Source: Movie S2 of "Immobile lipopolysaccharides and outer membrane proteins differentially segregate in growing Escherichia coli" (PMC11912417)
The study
The authors use live-cell imaging and microfluidics to ask how lipopolysaccharide (LPS) and the porin OmpF are incorporated into the outer membrane of E. coli as cells grow and divide.

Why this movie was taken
It follows LPS that was labelled before filming, in cells kept growing in a microfluidic "Mother Machine". Cells are a non-motile (flhD deletion) derivative of E. coli AB1157. Green is Alexa Fluor 488, click-linked to surface LPS carrying KDO-azide; LPS made after labelling carries no dye. One field of view shows parallel growth channels (the caption says 20; the frames seem to show a few more), each holding a file of cells. Channels are 1.2 µm wide and 25 µm long, closed at one end and open at the other to a channel of flowing fresh medium (M9-glucose, 37 °C). The "mother" cell is the one nearest the closed end; no label marks which end this is. Frames are 10 min apart, with printed times from 0 to 250 min. No scale bar is visible.

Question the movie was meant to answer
What happens to the amount and distribution of the labelled LPS in individual cells over time in the channels?

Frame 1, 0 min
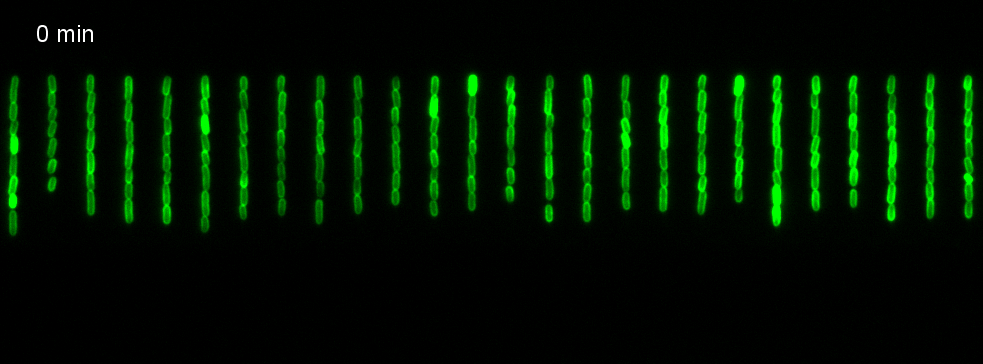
Each E. coli cell is wrapped in an outer membrane whose outer leaflet is mostly LPS. From other work, LPS is built at the inner membrane, carried across the periplasm by the Lpt protein bridge and inserted into the surface by LptD/E. These cells built KDO-azide into their LPS and the dye was then clicked onto it, so Alexa 488 marks a fixed pool of old LPS and anything inserted from now on is dark. The experiment asks how growth and division share out that pool: it could thin evenly over the surface, or stay in patches or at old poles where little new material enters.

At the start, essentially every visible cell still carries old LPS. Most cells show a bright rim around a dimmer interior, as expected for dye confined to the surface, and the label runs along side walls and around poles without obvious dark zones. Cells differ in brightness, probably through unequal azide incorporation or labelling; a few are filled and saturated, which hides their distribution and could reflect heavy labelling or dye entering a damaged cell. The files, mostly about six to eight rods, start flush at one end, probably the closed, mother-cell end, and finish raggedly at the other. Growth cannot be judged from one frame.

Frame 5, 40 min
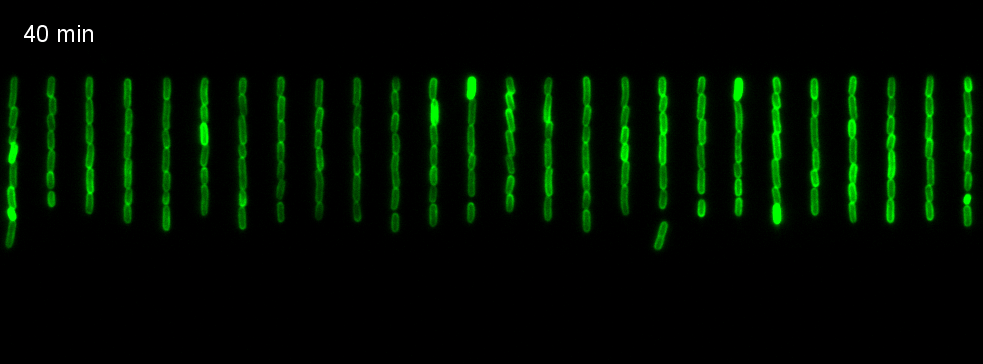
The cells are growing, slowly and unevenly, and adding dark LPS to the labelled surface. Files lengthen by about a fifth in 40 min, which is slow for 37 °C; the rate rises from about 2-3% to 6% per 10 min, so the cells are probably still recovering from labelling or loading. The flush end stays put while growth pushes cells outward, and at the ragged end some are lost: one saturated cell is gone by 10 min, and at 40 min another lies tilted beyond its file. This strengthens the reading that mother cells sit at the flush end.

Label per unit cell length drops by about a fifth, close to what this much growth would dilute, so bleaching need not contribute much. Old LPS still outlines both sides and poles with no clear unlabelled band, which fits new LPS entering at many sites along the envelope, though small dark patches could be blurred out. Bright spots where cells touch may simply be two labelled poles added together. Heavy labelling does not by itself mark dead cells: one very bright mid-file cell lengthens about as much as typical cells. The two saturated mothers lengthen by only about 10% and remain saturated, so they are slower to start, and any dimming in them is hidden.

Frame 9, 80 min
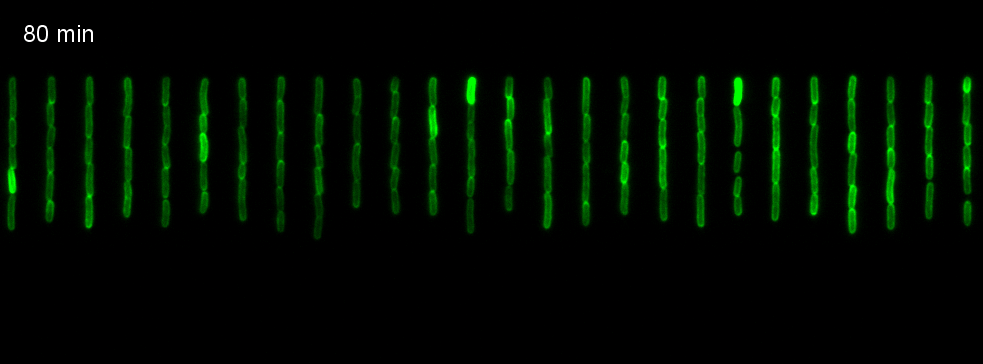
The cells are now growing faster and spreading their old LPS over more surface. Files lengthen by about 30% in 40 min, against about a fifth before, which fits recovery from a lag. The first divisions follow: in a few files a long cell pinches at midcell by 70-80 min, while most rods only elongate. Files still hold fewer, longer cells because growth pushes outer cells into the flow, including a saturated one lost by 50 min.

Elongating cells keep dimming by about as much as they lengthen, while label still follows both sides, without a dark midcell band. New LPS is therefore probably inserted at many sites along the side wall, diluting the old pool. A few outermost cells have a brighter free pole, which overlap with a neighbour cannot explain. In one early-dividing cell the new junction between sisters is fainter than its older, capped end. This hints that poles may keep more old LPS than walls, but it needs further growth to show.

The very bright cells are alive: those in mid-file show their rims as they lengthen and dim, and the two saturated mothers lengthen by roughly a fifth to a quarter, a little behind the others.

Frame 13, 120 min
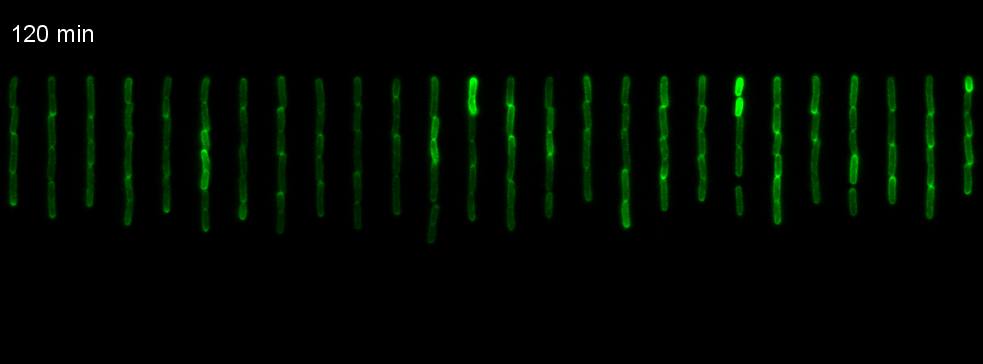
The cells have moved from elongation into division across most files, sharing their old LPS between daughters. Files lengthened by roughly 40-45% in 40 min, faster than before. Several rods have pinched into two similarly bright sisters, while one long filament-like cell kept elongating without separating.

Dilution continues: side walls dim along their length with no clear unlabelled band. Where sisters have just separated, their shared junction is often fainter than the junctions at their older ends, so the new poles probably contain more dark LPS made during septation. The old poles either keep label or lose it more slowly. Overlapping membranes brighten any junction, but here both kinds have two poles in contact.

The saturated mothers grow and divide too: one has divided into two very bright cells and the other has lengthened by about 40%. Growth keeps expelling outer cells, including a bright one by 110 min, so label leaves the channels with whole cells as well as thinning within them.

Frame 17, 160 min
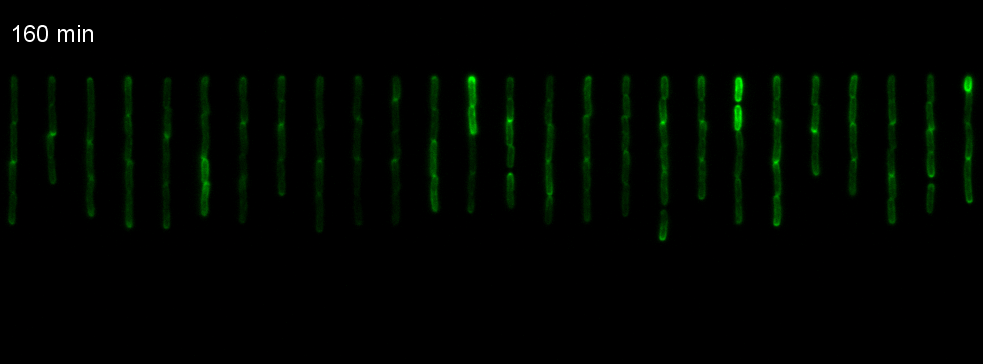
The cells are growing and dividing steadily, so each is spreading an ever smaller share of old LPS over its surface. Moderately labelled rods that can be followed lengthened by about 50% in 40 min, and their side walls dimmed along their whole length. The retained poles now stand out: in one file, a bright cap where two cells meet persists throughout while the adjoining walls fade, and fresh division junctions are faint. Because these junctions all have two touching poles, overlap alone cannot explain the difference. Old poles probably receive little new LPS and exchange little with the side wall.

The very bright mother-end cells have also lengthened, by about a third to a half, and dimmed enough to show rims. By contrast, one short bright mother has hardly grown and stays bright, suggesting that growth, more than bleaching, drives the dimming. Outward growth still removes whole cells: one file lost its bright outermost cell by 160 min, leaving only dimmer cells.

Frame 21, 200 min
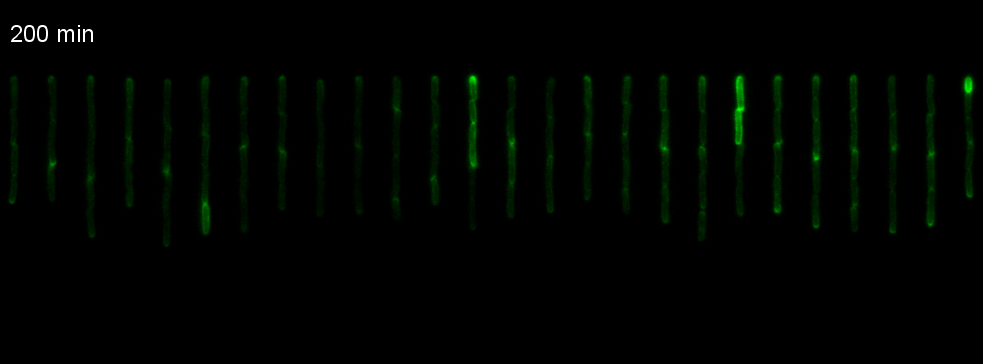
The cells keep growing exponentially and divide again, so old LPS is halved among daughters while each daughter's side wall thins further. In the file with a very bright mother pair, the pair's combined length grows by about 55% in 40 min. The mother divides, leaving a faint junction between daughters, while its pole at the closed end stays the brightest part. That pole has been inherited intact, so ageing mothers probably keep an old-LPS cap.

Stronger evidence that this is not just overlap comes from the neighbouring file: at 160 min a detached outer cell had one bright pole facing the gap and one dim pole, and that junction became bright when it touched its neighbour. The file's other bright junction also persisted throughout as it was carried outward and adjoining walls faded.

The short bright mother still barely grows or dims, again favouring dilution over bleaching. Outer cells continue to be flushed away, including one of a bright pair.

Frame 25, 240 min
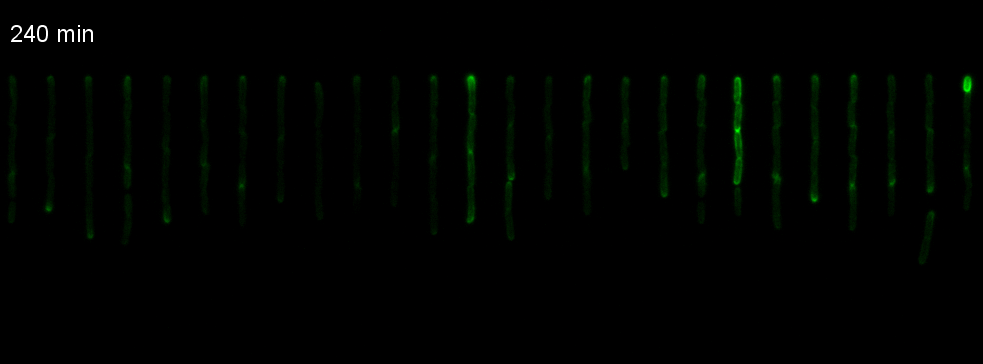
The cells complete another round of growth and division, and the old poles pass intact to the descendants. In one very bright file, the two labelled cells grow by a little over 50% together and both divide, giving four. The two new sister junctions are faint, while the older junction between the pairs stays bright, as expected if septation builds new poles largely from dark LPS.

Losing outer cells now provides a cleaner test of overlap. In several files the neighbour beyond a bright junction has been flushed away, and the remaining cell's exposed outer pole is still bright on its own. At the closed end, too, mothers' poles are now typically more than twice as bright as their files' side walls. Old poles therefore hold concentrated old LPS, probably because little is inserted there and little diffuses out.

Side walls thin further without obvious unlabelled bands. A dim cell next to the bright file stays dim, so neighbours do not visibly exchange LPS. The short mother still does not grow and keeps its bright rim, having faded by only a few per cent over these 40 min; bleaching and shedding therefore take little label from this cell.

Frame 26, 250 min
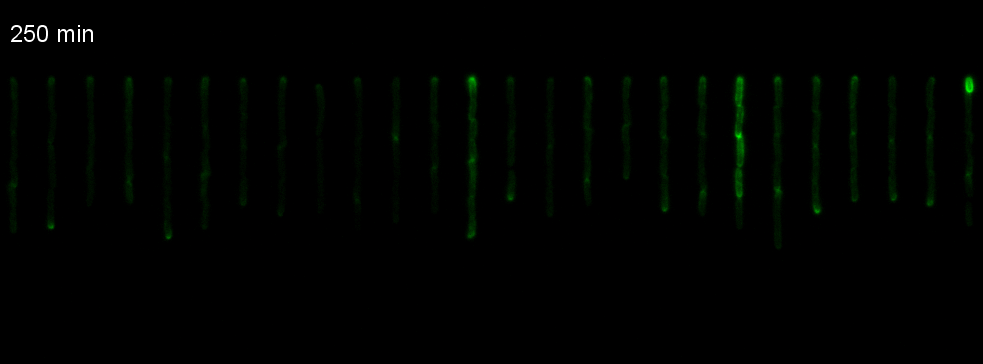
The cells go on growing at the same pace, so old LPS keeps thinning along the side walls while the old poles lose theirs much more slowly. The four descendants in the very bright file lengthen by about 12% in 10 min, a doubling time near an hour. Their old junction stays brightest as it is carried outward, while the outer sister pair has visibly parted, exposing dim new poles. The dim cell beyond now touches this file and stays dim.

Growth and flow remove outer cells from several files, and in at least two the pole left exposed at a formerly bright junction is still bright, repeating the test against overlap. The short mother remains short and bright.

Across the movie, label per unit cell length has fallen to about a tenth in typical files while their cells grew by a total factor of eight to nine. Growth alone therefore accounts for nearly all of the dimming, leaving only a small share for bleaching or shedding. Dispersed insertion probably does this dilution along the walls, leaving old LPS concentrated at inherited poles.

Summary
*E. coli* grows by inserting new LPS into its outer membrane, so LPS labelled before filming becomes a fixed pool shared among descendants. At 0 min the label outlined nearly every cell, along both sides and around the poles. Cells lengthened slowly at first (about 18% in 40 min), then 29% and 43% in the next two 40 min intervals, and settled by about 130 min at a doubling time near 65 min. By 80 min side walls had dimmed along their length without a dark midcell band; the first cells divided at 70–80 min and many by 120 min. From 120–160 min new division junctions were faint while older junctions stayed bright, so septation probably builds new poles largely from unlabelled LPS. By 200–250 min most side walls were faint, and old poles stood out at the closed end, at older junctions and on exposed outer cells. In the brightest file, two labelled cells became four by 240 min, with their old junction still bright. Throughout, growth pushed outer cells into the flow, removing their label from the channels.

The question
Labelled LPS per unit cell length falls steadily in growing cells, to about a tenth, and its distribution changes from a fairly even outline to weak side walls with brighter old poles. The movie answers the distribution question clearly: compare 0 and 80 min with 160, 200 and 250 min. The closed-end pole goes from about as bright as the side wall to about 2.7 times as bright by 240 min, though it also fades slowly. Bright exposed poles after neighbours left (210–250 min) argue against mere overlap. It answers the amount question well too: the fall nearly matches the eight- to nine-fold growth, two very bright lineages roughly doubled in length after 160 min while keeping about 90% of their total label, and a non-growing mother lost under a fifth from 70 to 250 min. Dilution and sharing at division therefore dominate; bleaching and shedding together are small but not separated, and saturation limits the brightest cells early on. The movie does not directly show insertion sites, and retention at poles could reflect little insertion, little diffusion, or both. In other work, new LPS enters along the cylinder and at the division site but not at old poles (PMC11898776), and inserted LPS hardly diffuses (PMC13590524), which favours both; that second study, however, saw no enrichment of old LPS at poles.

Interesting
1. One short mother did not measurably grow from 70 to 250 min, and kept over four-fifths of its label, while the rest of its file grew. It may be dormant, damaged or aged. The growth arrest is clear, its cause unknown. It also serves as a built-in, single-cell check on bleaching. A viability dye, a growth reporter and longer filming could separate the causes.

2. Growth began slowly in nearly all files, at about 2–3% per 10 min, and sped up smoothly to about 11% by 130 min. The acceleration is clear; that it reflects recovery from labelling or loading is a guess. Compare labelled, mock-labelled and unlabelled cells loaded identically. If LPS labelling slows growth, early dilution rates would underestimate normal ones.

3. Dim cells next to very bright ones kept dimming, about as fast as growth predicts, from 100 to 250 min, so old LPS is not visibly transferred by contact. I am fairly sure for large transfer, but small amounts would be missed. Mix labelled with unlabelled cells carrying a cytoplasmic marker, and measure the dye at their contacts.

